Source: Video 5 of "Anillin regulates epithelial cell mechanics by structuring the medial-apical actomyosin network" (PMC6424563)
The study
The authors lower or raise anillin, a protein that binds F-actin and myosin II, in frog embryos and test how this affects the mechanics of epithelial cells and tissue.

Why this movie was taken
Extracellular ATP was used as a stimulus to test the contractile response of the embryo surface. Three whole gastrula-stage embryos (stage 10.5) are shown side by side, animal hemisphere in view: control (left), anillin knockdown by morpholino (Anillin KD, middle) and anillin overexpression (Anillin OE, right). This is greyscale light microscopy on a stereoscope, with no fluorescent marker; light and dark speckling is natural pigment. ATP (50 mM; the paper gives both 40 nl and 320 nl) is added at the bottom centre of each embryo during imaging; the exact moment is not stated. The thick part of the dispensing needle is visible at the top right of each embryo. Each embryo is about 1.2 mm across. The printed clock runs from 0 to 418 s, about 4 s per frame.

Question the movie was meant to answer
How, if at all, does the surface of each embryo move after ATP is added, and does this depend on anillin level?

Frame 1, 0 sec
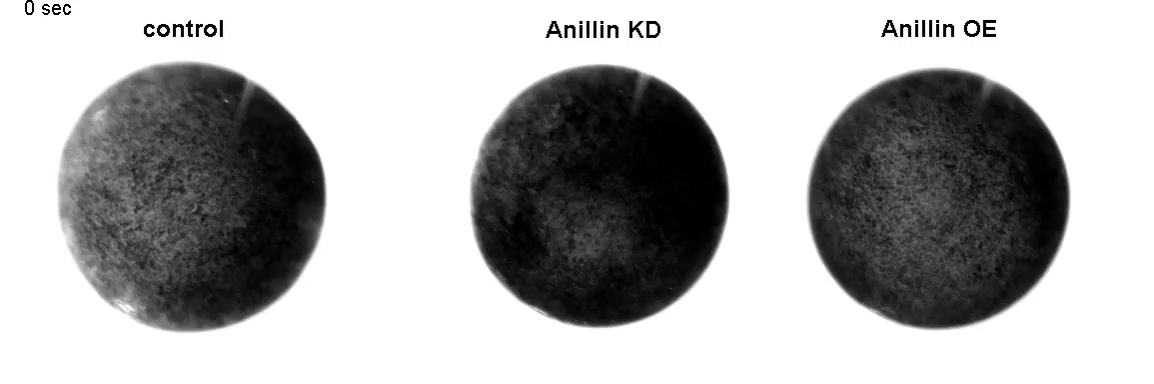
At rest, each gastrula is a ball of cells under a continuous epithelium. The animal hemisphere in view is the pigmented superficial layer, which lies over deep cells that roof the fluid-filled blastocoel. Each surface cell carries an apical cortex of F-actin and myosin II, coupled to its neighbours through apical junctions, so tension made in one cell is passed across the sheet. Anillin can bind both filaments, and in other work also active RhoA, so its level could change how much force the cortex makes, how that force is shared between the junctions and the apical surface, or how stiff the sheet is. In other studies of frog embryos, extracellular ATP makes this epithelium contract, probably through purinergic receptors, a calcium rise and myosin activation. The test is whether that response depends on anillin.

For now, all three embryos look mechanically balanced: their outlines are smooth and nearly round, and no fold, pucker or dimple breaks the surface. The overexpressing embryo's fine pigment mottling is spread without a contracted focus. The knockdown embryo is darker and patchier, but pigment and lighting vary between embryos, so this is not evidence of altered contractility. Individual cell borders are not resolved, so contraction will have to be read from pigment movement and embryo shape.

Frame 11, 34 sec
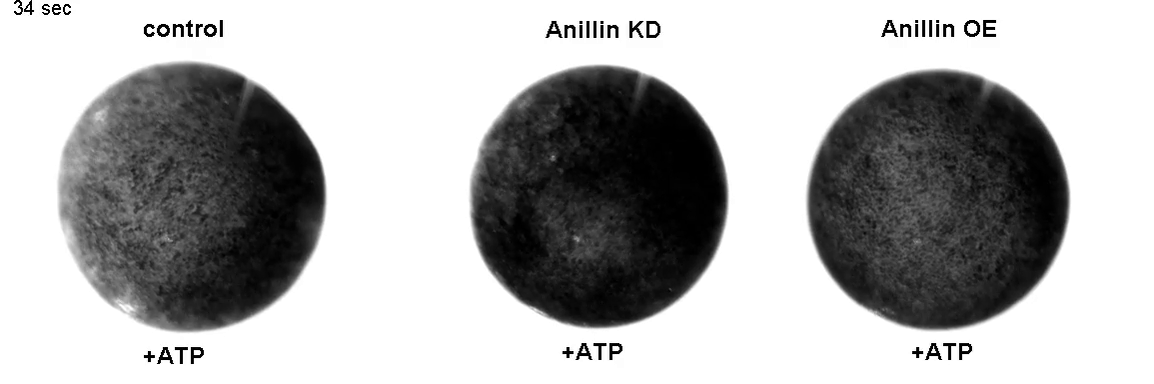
The three epithelia hold their resting force balance through the baseline and have not visibly contracted when ATP arrives. The +ATP label appears by 34 s and was absent at 26 s, so the stimulus is at most a few seconds old. The pigment pattern stays in place in every embryo and the outlines do not pull in or buckle. Normal, low and high anillin therefore all leave the surface steady over half a minute, which makes any large movement after this point easier to attribute to ATP.

A delay is expected: ATP has to reach the cells, and then receptor signalling, probably through calcium, has to activate myosin before enough force builds to move a sheet of coupled cells. Those early steps cannot be seen without a reporter. A few tiny glints appear, clearest on the knockdown embryo, but without pigment gathering around them they are more likely reflections or particles than contracting cells.

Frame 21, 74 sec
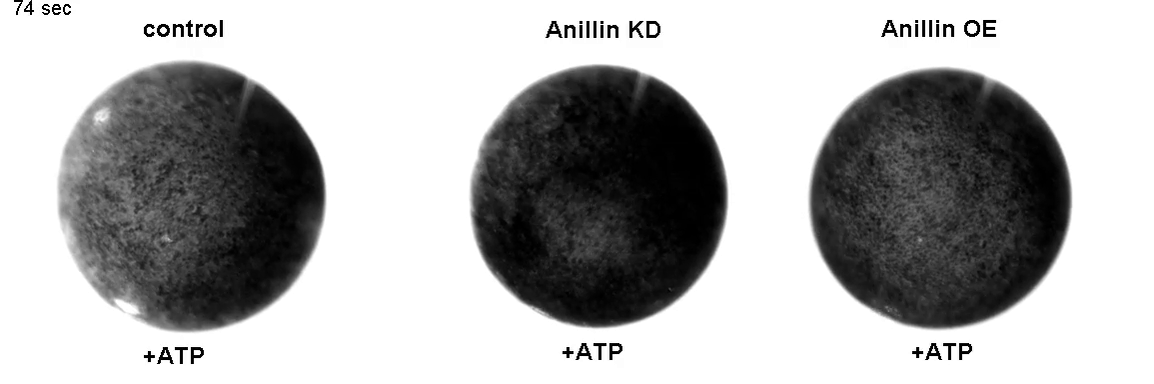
The control epithelium has begun to contract. From about 42 s, some 12 s after the +ATP label first appears at 30 s, pigment speckles in its central animal region draw closer together, and by 74 s that region has lost about 3% of its visible area. Pigment on the needle side slides toward the lower half, where ATP is added, while the outline stays put, so apical surfaces are shortening and pulling the coupled sheet along. In other work, frog ectoderm starts contracting 10-20 s after wound lysate, in which ATP is the main nucleotide signal (PMC12516192). Receptors, calcium and myosin are the likely route, though nothing here reports them.

The overexpressing embryo contracts sooner but less: its lower half shrinks by about 3% near 62 s and is already easing at 74 s, while its centre loses only about 1%. The whole embryo also starts to roll, since its pigment shifts two to three times as far as its margin.

The knockdown sheet does not shorten; its central area changes by no more than about 1%, toward expansion. Its pigment is dark but clear enough for a shrinkage like the control's to show. A first difference with anillin level therefore appears here, in one embryo each.

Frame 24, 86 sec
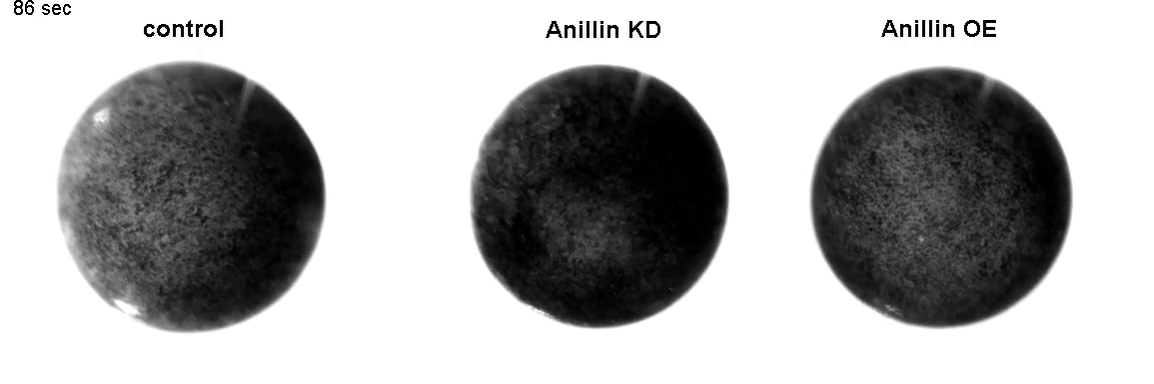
The control epithelium keeps contracting, its central region going from about 3% to nearly 5% area loss in these 12 s. Pigment on the needle side has now travelled up to about 16 µm toward the lower half, while speckles near the lower margin have moved only 2-3 µm. The cells therefore converge within the sheet rather than the embryo simply shifting. The outline holds because deep cells and internal pressure support the ball, so the shrinking centre is probably paid for by stretch elsewhere in the sheet.

The overexpressing sheet is doing the opposite near the ATP site. Its lower half, which was about 2.5% contracted at 74 s, is now within 1% of its resting area, although the centre is still slightly contracted. Its response is thus smaller and shorter than the control's. The embryo is still rolling, with pigment moving about 10 µm in this interval and the margin less.

The knockdown sheet stays near its resting size. The +ATP label disappears between 78 and 82 s, so it probably marks the period of addition, and the control's continued shortening shows that the contractile machinery is still active as it ends.

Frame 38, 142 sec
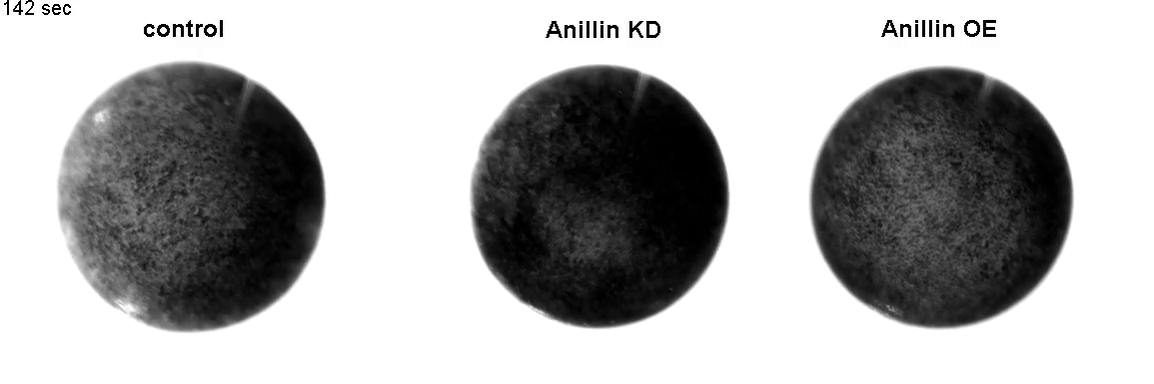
The control contraction reaches its peak and begins to let go. Its central region has lost nearly 7% of its visible area at about 122 s, some 90 s after the label appeared, and has eased to about 6% by 142 s. The lower half follows later, reaching about 5% near 134 s, so the contracting zone has spread from the centre toward the lower margin. Needle-side pigment has been carried about 20 µm, yet no fold or dimple forms, which means many cells each shorten a little instead of a few constricting sharply. The bright margin reflection seen during the build-up weakens, in keeping with a change in surface tilt.

The overexpressing sheet crosses back through its resting area at about 100 s and then expands: by 142 s the visible cap is about 2.5% larger, most on the needle side, while the outline is almost unchanged. Its whole-embryo shift ends by about 110 s, after which speckles still separate, so this is strain in the sheet and not just rolling.

The knockdown centre remains within about 1% of rest. A strip near its lower margin shortens by 2-3%, with matching stretch above it, possibly a weak local response but close to the detection limit.

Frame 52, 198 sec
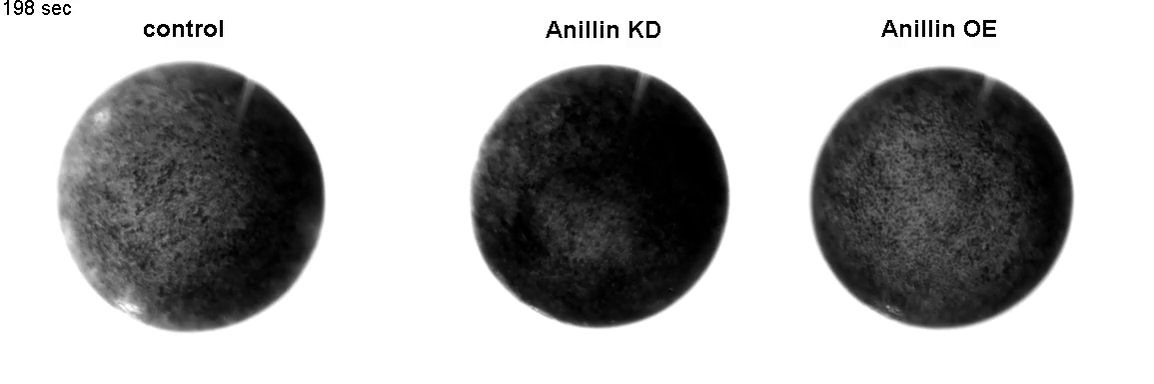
The control epithelium is relaxing. Its central area loss halves, from about 6% to about 3%, and the displaced pigment drifts back toward the needle side. The contraction was therefore reversible: once the stimulus fades, probably as ATP is diluted or broken down and calcium falls, myosin pull drops and the stretched surroundings draw the cells open again. Relaxation is slower than contraction, as expected for a sheet that also flows a little while loaded.

The overexpressing sheet keeps expanding. Its visible cap grows from about 2.5% to 4.5% above its resting area, mainly on the needle side, and central pigment now moves about 13 µm toward the lower margin while the outline stays still. Near that margin the speckles crowd together. The cap could be pulled outward by cells contracting at the edge or out of view, or it could be yielding after its short contraction; pigment alone cannot tell these apart.

The knockdown sheet is unchanged, with its centre within about 1% of rest and the weak shortening near its lower margin no stronger. One embryo has contracted and is recovering, one has barely moved and one is spreading, so the three anillin levels now differ in kind as well as in strength.

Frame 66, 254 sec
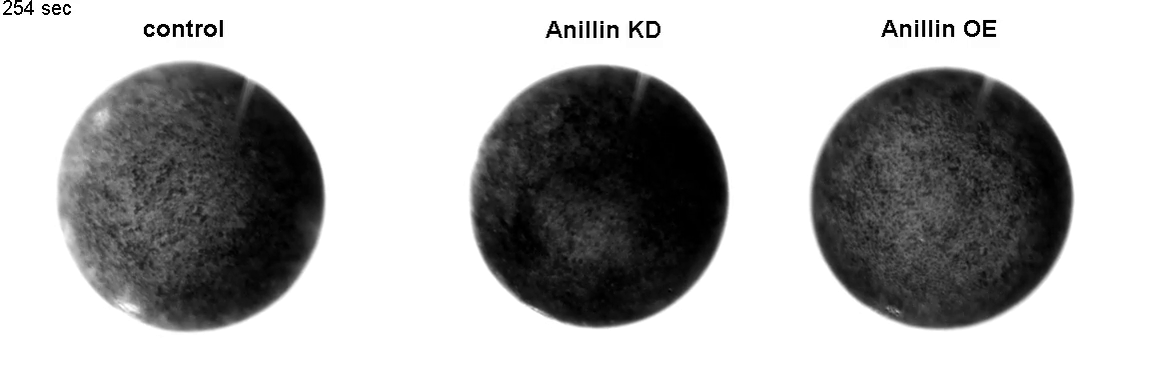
The overexpressing epithelium is spreading steadily. Its visible cap goes from about 4.5% to 7.5% above resting area in 56 s, and speckles move about 14 µm toward the lower margin and outward to the sides, while the outline does not enlarge. The needle-side half and the flanks stretch most, and the strip beside the lower margin is compressed. Rolling alone would stretch one half as much as it foreshortens the other, so it cannot account for an overall gain; the sheet itself is being extended. Normal epiboly is an unlikely explanation because it expands this tissue over hours, not minutes.

Excess anillin therefore does not lock the surface in place. The cells stay joined as they stretch, with no visible tear, so the pull is being carried across the junctions. Whether it comes from contraction beyond the margin or from loss of resistance in the cap is open.

The control continues to relax, its central area loss falling from about 3% to about 1.6%, with pigment returning toward its starting arrangement. The knockdown holds its resting spacing to within about 1%, which makes a simple delay in its response less likely.

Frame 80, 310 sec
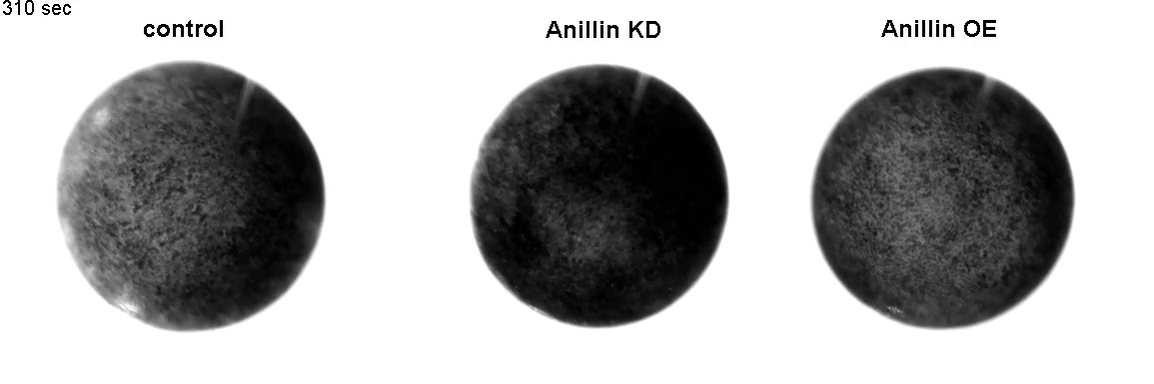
The control epithelium is almost back to its resting size: its central area loss shrinks from about 1.6% to a few tenths of a percent by 310 s. Pigment clusters have returned close to their starting positions with the same neighbours. A contraction of about a minute and a half has thus been undone over roughly three minutes, so most of it was stored elastically or actively reversed instead of being fixed by cells changing places.

The overexpressing sheet still expands, from about 7.5% to nearly 11% above its resting area. Its speckles spread away from a point nearer the needle side, and those in the lower half move about 10 µm or more toward the lower margin. The side margins shift together by only about 3 µm, so the motion is within the sheet. Its coarser-looking mottling partly reflects speckles moving apart, though a change in focus may add to it.

The knockdown surface remains quiet. Since pigment movement of a percent or so can be read in this embryo, low anillin goes with a much weaker response here, unless less ATP reached it.

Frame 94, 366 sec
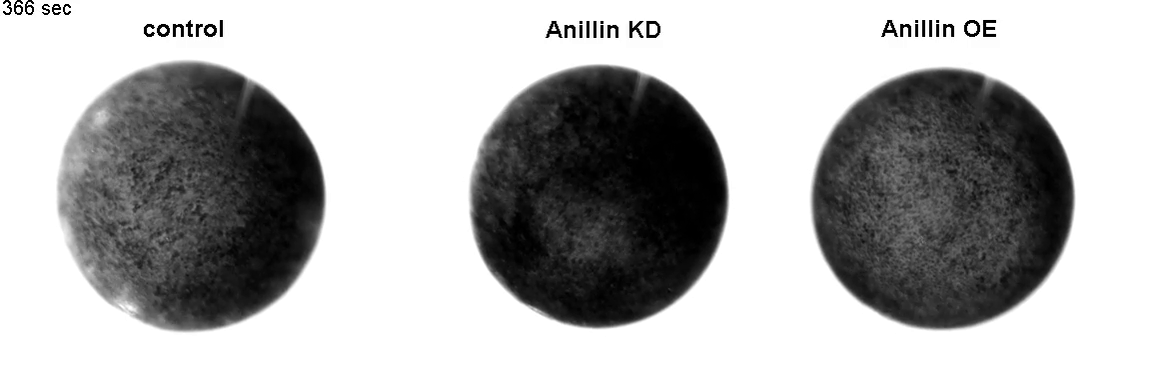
The overexpressing epithelium goes on spreading but is slowing: its visible cap gains about 2% in these 56 s, against more than 3% in the previous interval, and now stands about 13% above its resting area. The needle side and flanks are the most stretched, while pigment is crowded by roughly 10% beside the lower margin. A cluster of glints at that margin fades between about 330 and 354 s, as would fit surface being carried and tilted there, although moving fluid could also do it. The slowing suggests that the outward pull is fading or that the stretched cells resist more.

The control has passed through its resting size and become about 1% larger. This small overshoot could be loss of resting tension after the contraction, slow spreading of the cap, or a slight change in surface height.

The knockdown sheet still matches its starting spacing to within about 1%. It has neither contracted as the control did nor spread as the overexpressing sheet does, so its calm is not simply what every embryo shows at this time.

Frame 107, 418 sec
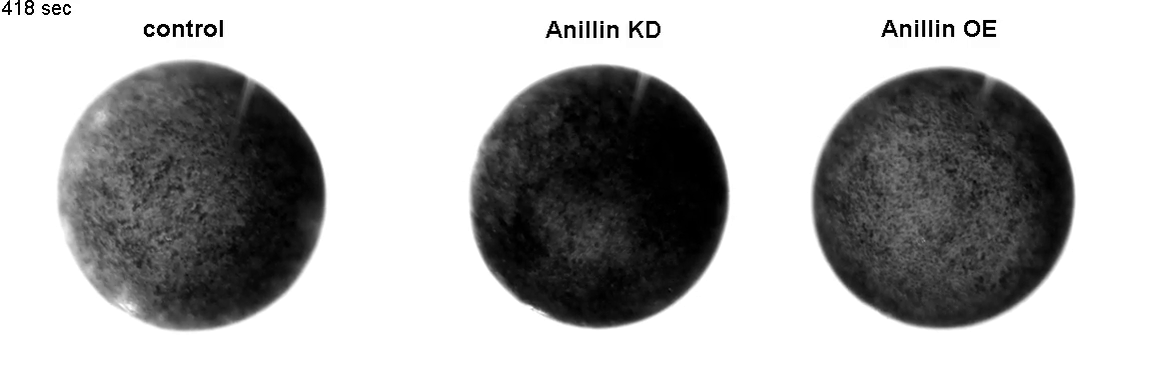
The three epithelia end in different mechanical states. The control has contracted and recovered, and its cap is now nearly 2% larger than at rest, so the overshoot is still growing slowly. The overexpressing sheet has almost stopped spreading, gaining only about 1% in this interval, with its visible cap about 14% above its resting area and its outline radius changed by only about 0.2%. The knockdown sheet ends within about 1% of where it began.

All three surfaces remain continuous, with no visible tear, so the junctions hold at each anillin level. With normal anillin the sheet shortens strongly and reversibly. With little anillin it hardly shortens, which could mean too little force, or force that is poorly gathered by the apical network or passed on to neighbours. With excess anillin it shortens briefly and then extends, so more anillin does not simply give a larger version of the control response.

These are single embryos and the ATP dose at each surface is not reported. A calcium or myosin reporter, with the same pigment analysis in many embryos, would separate poor delivery from a change in the contractile network.

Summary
The gastrula's surface epithelium is a sheet of cells whose actomyosin cortices pull on one another through apical junctions, while internal pressure and deep cells resist. In other work, nucleotides outside the cells make this sheet contract through the receptor P2Y2 and actomyosin, and contraction starts within 10-20 s of applying wound lysate (PMC12516192). Anillin could tune that pull by binding F-actin and myosin II.

From 0 to 34 s all three sheets rest. The +ATP label is shown from 30 to 78 s. The control starts to contract at about 42 s, loses nearly 7% of the visible area of its central region by about 122 s, is half recovered near 190 s and back to its resting size by about 314 s. The overexpressing embryo contracts briefly, by about 3% in its lower half near 62 s and about 1% at the centre, while the embryo rolls. It then reverses at about 100 s and spreads until its visible cap is about 14% above resting area. The knockdown centre stays within about 1-1.5% of rest. The outlines hardly change, so the movement lies in the pigment, and no surface visibly tears.

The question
The surface of the control moves inward after ATP and relaxes again, and the response differs with anillin level. With anillin lowered the contraction is nearly absent; with anillin raised it is brief and small and gives way to expansion. The evidence is the changing spacing of pigment speckles, by a few percent, which is hard to see by eye. The knockdown is dark, but a shrinkage of the control's size would have been readable in its pigment. The movie shows one embryo per condition and does not report how much ATP reached each surface, so the ranking needs replicates. It does not show the molecular cause. In the companion F-actin movie from the same paper, ATP makes medial-apical F-actin rise and fall in the control and stay raised with excess anillin, with little rise in the knockdown, although the knockdown cells there also shift and blur.

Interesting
1. The overexpressing sheet expands after a short contraction. The expansion is well supported: speckles separate while the outline radius changes by about 0.2%, and rolling alone would not give an overall gain. Its cause is not known. Cells contracting at the edge or out of view could pull the cap outward, or the cap could yield. Side-view imaging and labelled membranes over the whole surface would separate these.

2. The control contracts for about 80 s but takes about three minutes to recover, then overshoots by 1-2%. Slow loss of F-actin or myosin, or a sheet that flows while loaded, could explain this. Confidence is high for the timing and moderate for the overshoot, which could include slow spreading or a change in surface height. A second ATP pulse after recovery, with a myosin reporter, would test whether resting tension has fallen.

3. In the knockdown, a strip near the lower margin shortens by 2-3% while the tissue above it stretches by a similar amount. This could be a weak local response that is not passed across the sheet, or a slight tilt. Confidence is low because the movements are below 5 µm. Many knockdown embryos, with buffer-only controls, would decide.

